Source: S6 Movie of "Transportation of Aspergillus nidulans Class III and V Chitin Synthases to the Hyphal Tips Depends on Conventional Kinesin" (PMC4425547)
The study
Hyphae grow at their tips and need chitin-synthesising enzymes for cell wall building. The authors tag two chitin synthases, ChsB and CsmA, with GFP and film them in living hyphae of wild type and of strains lacking one of two microtubule motors, KinA (kinesin-1) or UncA (kinesin-3).

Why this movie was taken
It shows GFP-ChsB, expressed from the chsB promoter, in a strain in which kinA is deleted, and belongs to a set with matching wild-type and uncA-deletion movies. Cells were grown on cover slips in glycerol minimal medium and imaged by wide-field fluorescence with a 63x oil objective. There is one panel and one channel; the grey image appears contrast-inverted, so darker means more GFP-ChsB. Frames are 200 ms apart for about 60 s. The printed clock, in seconds, and the 5 µm scale bar are turned sideways at the left.

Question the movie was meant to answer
Without KinA, where in the hypha is GFP-ChsB found, and does any of the signal move, in which direction and how often?

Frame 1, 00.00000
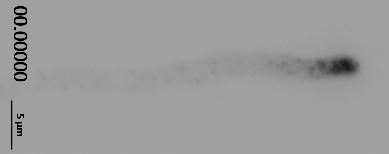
This is the growing end of an *A. nidulans* hypha, a tube that extends only at its apex, where new wall must be built continuously. ChsB is a transmembrane chitin synthase, so it has to travel in membranes. In filamentous fungi generally, secretory vesicles ride microtubules toward the tip on kinesins, gather near the apex (often in a Spitzenkörper), and are delivered over the last stretch by actin and myosin. Dynein carries endosomes and recycled cargo back, while kinesin-3 (UncA) moves many endosomes outward. Deleting *kinA* removes kinesin-1, testing whether ChsB needs that motor to reach the tip or whether UncA and other routes suffice.

At the start, this hypha still concentrates GFP-ChsB at its apex: the strongest signal fills the last 3 µm or so and peaks slightly behind the extreme tip, more like a pool of vesicles than a thin membrane cap, though wide-field blur could hide a membrane fraction. Separate puncta, probably vesicles or endosomes, trail through the next several micrometres, and only a few faint ones lie in the weakly labelled shaft farther back. KinA is therefore not absolutely required for apical accumulation in this cell. A single frame cannot show whether the puncta move, or how the pool compares with wild type.

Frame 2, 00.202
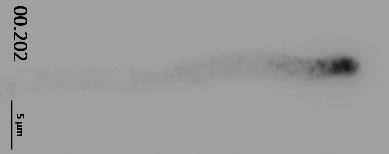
The apex keeps its GFP-ChsB pool essentially unchanged over 0.2 s, with the peak still just behind the extreme tip. Visible extension is not expected: even at 1 µm per minute, a hypha would advance only about 3 nm in this time.

The interval is long enough to reveal fast transport, though. In other filamentous fungi, motor-driven endosomes often run at 2–3 µm/s, which would carry one about half a micrometre between these frames. The few recognisable faint puncta in the shaft stay close to where they were, so they are probably paused, tethered or only jiggling. Just behind the apical pool, the puncta change slightly in contrast and arrangement, but they are too crowded to match one by one, and slipping in and out of focus would look the same. No directed run can be identified yet. One frame pair says little about how often runs occur without KinA.

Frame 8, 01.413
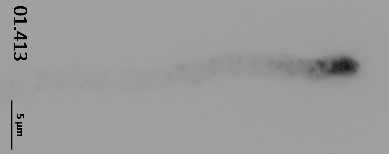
The hypha keeps GFP-ChsB gathered at its apex while most visible carriers farther back hardly travel. Over 1.2 s a steady run at the 2–3 µm/s typical of fungal endosomes would cover roughly 2.5–3.5 µm, yet the few recognisable puncta in the shaft hold their places and none can be followed toward or away from the tip. This strengthens the earlier reading that they are paused or tethered, although dim or out-of-focus carriers could still pass unseen.

The clustered puncta several micrometres behind the apex also persist, changing contrast more than position. Some may be Golgi cisternae, which move little in *A. nidulans* and would hold ChsB on its way to secretion, or stationary endosomes; GFP-ChsB alone cannot tell these apart. The faint haze in the shaft weakens slightly, which may be bleaching rather than ChsB leaving. The apical pool stays put, but an unchanged pool could still be exchanging vesicles.

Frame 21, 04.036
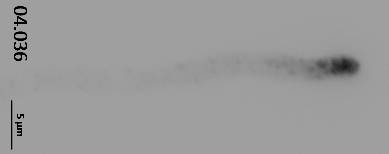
The hypha keeps its apical GFP-ChsB pool in place for another 2.6 s, and no carrier makes a traceable run in either direction. A moving endosome at 2–3 µm/s would have crossed about 5–8 µm in this time, yet the same faint puncta sit at nearly fixed positions along the shaft, some now recognisable for several seconds. That argues for a parked population rather than a chance pause. Golgi cisternae would fit, since in *A. nidulans* they typically mature over a minute or more, but tethered endosomes would too.

Just behind the apex, the grainy texture shifts subtly while the pool's outline holds, perhaps from small vesicles jostling or slight focus changes. Arrivals and losses are therefore either balanced or small compared with what is stored. Long-range transport without KinA may be infrequent or too dim to see here. Four seconds is too short to set its rate, and only the matching wild-type movie could show whether it is reduced.

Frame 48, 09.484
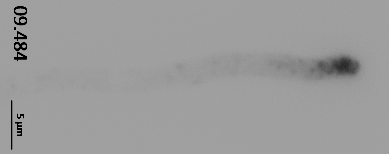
The hypha holds its GFP-ChsB pool at the apex for another 5.4 s, and its shaft carriers still show local wobble rather than transport. The clearest punctum, about 18 µm behind the tip, can be recognised throughout and barely shifts. A neighbour, about 1.5 µm closer to the tip, blurs and shifts by only a few tenths of a micrometre. That fits a tethered compartment jiggling or drifting out of focus, and is far too little for a motor run. Persistence for over 9 s suits Golgi cisternae or docked endosomes better than vesicles in transit. In wild-type *A. nidulans*, internal ChsB puncta largely coincide with the trans-Golgi network, where ChsB stays for about a minute (PMC5880334), so parked Golgi is the likelier identity.

The apical signal falls by about 6% and the subapical cluster by about as much, without any visible procession toward the apex, so bleaching or defocus explains the fading better than ChsB delivery. The tip does not measurably advance, but at 1 µm per minute it would gain only about 0.09 µm, so growth without KinA cannot be judged yet.

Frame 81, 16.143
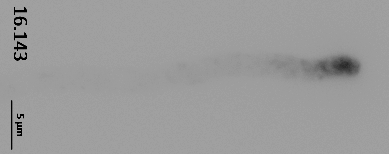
The hypha keeps GFP-ChsB concentrated at its apex for another 6.7 s, with the peak still just behind the extreme tip, although the pool's signal falls by about 7%. The subapical region and shaft fade at least as fast, which bleaching would produce and which gives no sign that ChsB is passing from one region to another. The pool could be stably held or turning over; its brightness cannot tell which. The punctum about 18 µm back still marks nearly the same place, though more faintly, extending the case for a parked compartment to 16 s.

Closer to the apex, the ChsB-containing compartments rearrange locally. A small punctum is now distinct near the cell edge, about 4 µm behind the tip, but no run leads to it, so it may have come into focus or separated from the crowd rather than travelled there. No carrier can be followed over micrometres in either direction, although brief, dim runs could escape notice.

The far shaft looks emptier mostly at the end of the interval. Bleaching, defocus or an image-processing step could erase such weak signal, so this is not evidence that ChsB moved to the tip.

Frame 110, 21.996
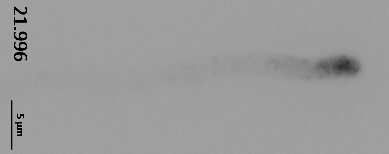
The hypha keeps its GFP-ChsB pool at the apex for another 5.9 s, still peaking just behind the extreme tip, while the pool's signal drops by about 7%. Subapical signal fades slightly faster, so bleaching is the simplest cause and no transfer toward the apex is implied. The last few micrometres show the main change. The small edge punctum about 4 µm behind the tip becomes less distinct, while another spot stands out about 5 µm back. I cannot link them as one carrier moving rearward, so local jostling, fusion or focus shifts are equally possible.

Farther back, compartments about 15 µm and 18 µm behind the tip hold their places. About 30 µm behind the tip, very faint puncta do so too, so the far shaft noted as emptier still holds some ChsB compartments. One more spot nearby is clear only at the end, with no path leading to it; a passing carrier or a compartment entering focus could explain it. Sustained transport in either direction remains undemonstrated, though fast, dim runs could be missed.

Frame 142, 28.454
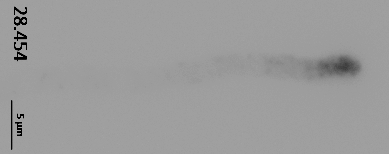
The hypha keeps its GFP-ChsB pool at the apex for another 6.5 s, still densest just behind the extreme tip, as the pool's signal fades by about 8%. Within that pool, the lobe at its rear blends into the rest and the grain changes from moment to moment. Crowded vesicles shuffling locally would do this, but so would small focus shifts. The spots about 4–5 µm back lose definition without any visible track toward or away from the tip, and slight blur or bleaching could account for that.

About 30 µm back, weak ChsB compartments fade and reappear within roughly half a micrometre of the same places. This makes flicker in focus or noise a likelier explanation than a passing carrier for the spot that appeared there at the end of the last interval. The compartments about 15 µm and 18 µm back also remain, having wandered no more than about 0.6 µm since the start. At 28 s this outlasts a vesicle in transit and is within the roughly one-minute stay of ChsB in trans-Golgi cisternae seen in wild type (PMC5880334). No micrometre-scale run is traceable without KinA, though brief dim ones could be missed. Tip advance is still too small to measure.

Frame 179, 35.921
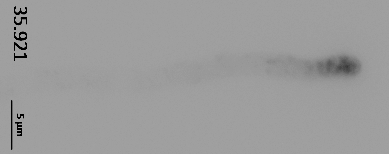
The hypha keeps its ChsB store at the apex for another 7.5 s, but the material inside that store is rearranging. By the end, the pool looks more granular, with several dense spots separated by paler gaps, while its outline and its peak just behind the extreme tip stay put. Clusters of vesicles shuffling within a confined apical region would probably look like this, although a slight focus change could also sharpen the grain. The store's signal fades by another 7%, as bleaching would produce.

About 9 µm behind the tip, a small punctum at the cell edge stands out more clearly at the end. ChsB signal was already present there, and no track leads to the spot, so it is better read as a resident compartment than as an arrival. The punctum about 18 µm back, followed from the start, has lost well over half of its contrast but can still be found in place at 36 s. One about 15 µm back remains clearer and has crept less than a micrometre. Such creeping is far slower than a motor run. I can trace no run toward or away from the tip, though fast, dim runs could be missed.

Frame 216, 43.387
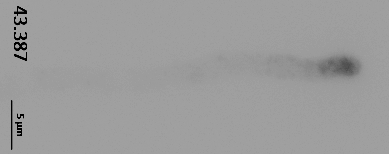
The hypha still keeps its GFP-ChsB store at the apex without KinA, and over these 7.5 s that store rearranges internally rather than moving. Its dense spots and paler gaps persist for several seconds, then merge into a smoother mass by the end, with the peak still about 1.5 µm behind the tip. Vesicle clusters mixing in a confined region would do this, but so would a small focus shift. The store fades by about 8%, and the weaker signal just behind it by about 15%. Part of the latter could have joined the pool, dispersed or defocused, and no track distinguishes these.

Farther back, ChsB compartments on opposite edges of the hypha about 9 µm behind the tip behave differently: one dims, the other holds both its place and most of its contrast. A patch about 16–17 µm back flickers within half a micrometre, and spots about 14 µm and 27.5 µm back also stay put, so the shaft still contains parked compartments. I can follow no micrometre-scale run in either direction, and the tip does not measurably advance.

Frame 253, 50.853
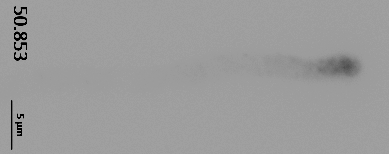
The hypha keeps its GFP-ChsB store at the apex for another 7.5 s, with the peak still about 1.5 µm behind the tip. The store's dense spots shift and soften towards the end, consistent with local vesicle shuffling or focus changes. Its signal falls by about 11%; the shaft fades faster still, so bleaching is the simplest cause and nothing suggests that the shaft is feeding the tip.

Several ChsB compartments remain parked despite the fading. A small spot at the cell edge about 12 µm back stands in the same place through the interval and sharpens towards its end, so it is resident rather than a passing carrier. Others about 9.5, 14 and 27.5 µm back also hold their positions, and the patch about 16–17 µm back weakens and brightens where it is. Immobility therefore does not simply reflect loss of visible compartments, although carriers dimmer than these would be harder to see than early on.

The tip again makes no measurable advance. At 1 µm per minute, 50 s of growth would total about 0.8 µm, so this hypha is probably extending more slowly or pausing; this alone does not implicate KinA loss, since glycerol medium also supports slow growth.

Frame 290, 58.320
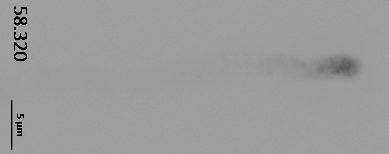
The hypha nears the end of the minute with its GFP-ChsB store still at the apex and peaking about 1.6 µm behind the tip, so tip localisation in this cell persists without KinA. The store's grain softens and its signal falls by another 9%, continuing the fading that bleaching most simply explains.

Farther back, the same compartments stay parked. The edge spot about 12 µm back keeps its place for most of these 7.5 s and only then loses contrast, which argues against a brief carrier. Spots about 9.5, 14 and 27.5 µm back also remain, and the patch about 16–17 µm back sharpens again within half a micrometre of where it was.

I can follow no directed run in either direction, though short, dim ones could have been missed. Myosin-V is the best-known alternative supplier of the apex: in *A. nidulans*, secretory vesicles are cargo of both kinesin-1 and myosin-V, and losing both motors is nearly lethal (PMC9802684). UncA is less likely to be the main substitute, because it chiefly moves endosomes. The store may also turn over slowly, and photobleaching of the apex would help decide.

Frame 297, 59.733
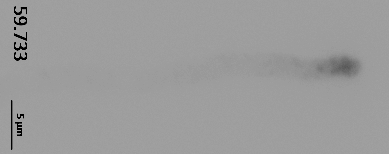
The hypha leaves its GFP-ChsB distribution essentially unchanged over these last 1.4 s. The apical store still peaks about 1.5 µm behind the tip, and a compact spot at its rear, about 4 µm back, holds its place throughout. A carrier running at 2–3 µm/s would have moved roughly 3–4 µm, so this spot is probably a vesicle cluster or compartment held at the edge of the store.

The spot 16–17 µm back blurs without any path leading away, and those about 9.5, 14 and 27.5 µm back stay where they were. Focus changes or noise explain the flicker better than transport does.

Over the minute, this *kinA*-deleted hypha keeps ChsB at its apex while its signal falls by about half, the subapical region and shaft fading at least as much; the tip advances no more than about 0.2 µm; and I can trace no directed run either way. Kinesin-1 is therefore dispensable for maintaining that accumulation here over a minute, although this does not show how the store was built. Whether its loss reduces delivery or run frequency needs the wild-type comparison and more hyphae.

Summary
A hypha extends at its apex, so ChsB, a transmembrane chitin synthase, must reach it in membrane carriers. In *A. nidulans*, secretory vesicles are cargo of kinesin-1 and myosin-V (PMC9802684), and ChsB that leaves the apex is endocytosed and returned through trans-Golgi cisternae, where it stays for about a minute (PMC5880334). Here, without KinA, the hypha held a dense GFP-ChsB store in its last 3–4 µm from 0 to 59.7 s, peaking about 1.5 µm behind the extreme tip. The store became grainier around 36 s and smoothed by 43 s, probably through local vesicle shuffling or focus change. Shaft compartments stayed parked: one about 18 µm back kept its place for over 35 s, and one about 14–15 µm back crept less than 1 µm through the movie. Signal in the store fell steadily by about half, with the subapical region and shaft fading at least as much. Bleaching is the simplest cause, although ChsB loss cannot be excluded. The tip advanced no more than about 0.2 µm. The store could be static or balanced by undetected delivery and recycling.

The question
Without KinA, GFP-ChsB is mainly at the apex, with weaker compartments behind it and sparse, faint ones in the shaft, from 0 to 59.7 s. Following signal along the hypha through every frame, I found no convincing run toward or away from the tip at about 1 µm/s or faster lasting 2–3 s; positions instead wandered by less than about 1 µm over tens of seconds. The same analysis of the matching wild-type movie shows several micrometre-scale runs at roughly 1–2 µm/s, both toward and away from the tip, and it recovers simulated carriers fainter than the brightest shaft puncta when they are added to this movie. Long-range movement is therefore rarer or dimmer in this hypha than in that wild-type one, which fits a need for kinesin-1 in ChsB transport. Shorter, dimmer or crowded carriers, especially in the last 5 µm, could still be missed, and one hypha per strain cannot set a frequency.

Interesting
1. ChsB forms a broad store set back from the tip. Its peak lies about 1.7 µm behind the outer edge and it is nearly 4 µm long, against about 1.0 µm and 2 µm at the start of the wild-type movie, where a compact, probably Spitzenkörper-like, spot sits at the tip. Without KinA, vesicles may gather near the apex but focus poorly into a Spitzenkörper. I am confident of the positions, less so of the cause: this is one hypha each, and the tip was not clearly growing. Imaging FM4-64 and a vesicle SNARE in many growing hyphae of both strains would test it.

2. Shaft compartments stay in place for tens of seconds. Trans-Golgi cisternae are the likeliest identity, given where ChsB puncta lie in wild type (PMC5880334), but tethered endosomes are possible. I am sure of their persistence, not of their identity. Co-imaging trans-Golgi and Rab5 endosome markers would separate these.

3. The apical store persists while the tip makes no clear advance and no carriers visibly arrive. ChsB may be held during slow growth or a pause, or delivered over short distances, most plausibly by myosin-V, since losing it together with KinA is nearly lethal (PMC9802684). This is tentative: one minute is short. Apical photobleaching would measure turnover, and depleting myosin-V or deleting *uncA* in this strain would test who supplies the tip.

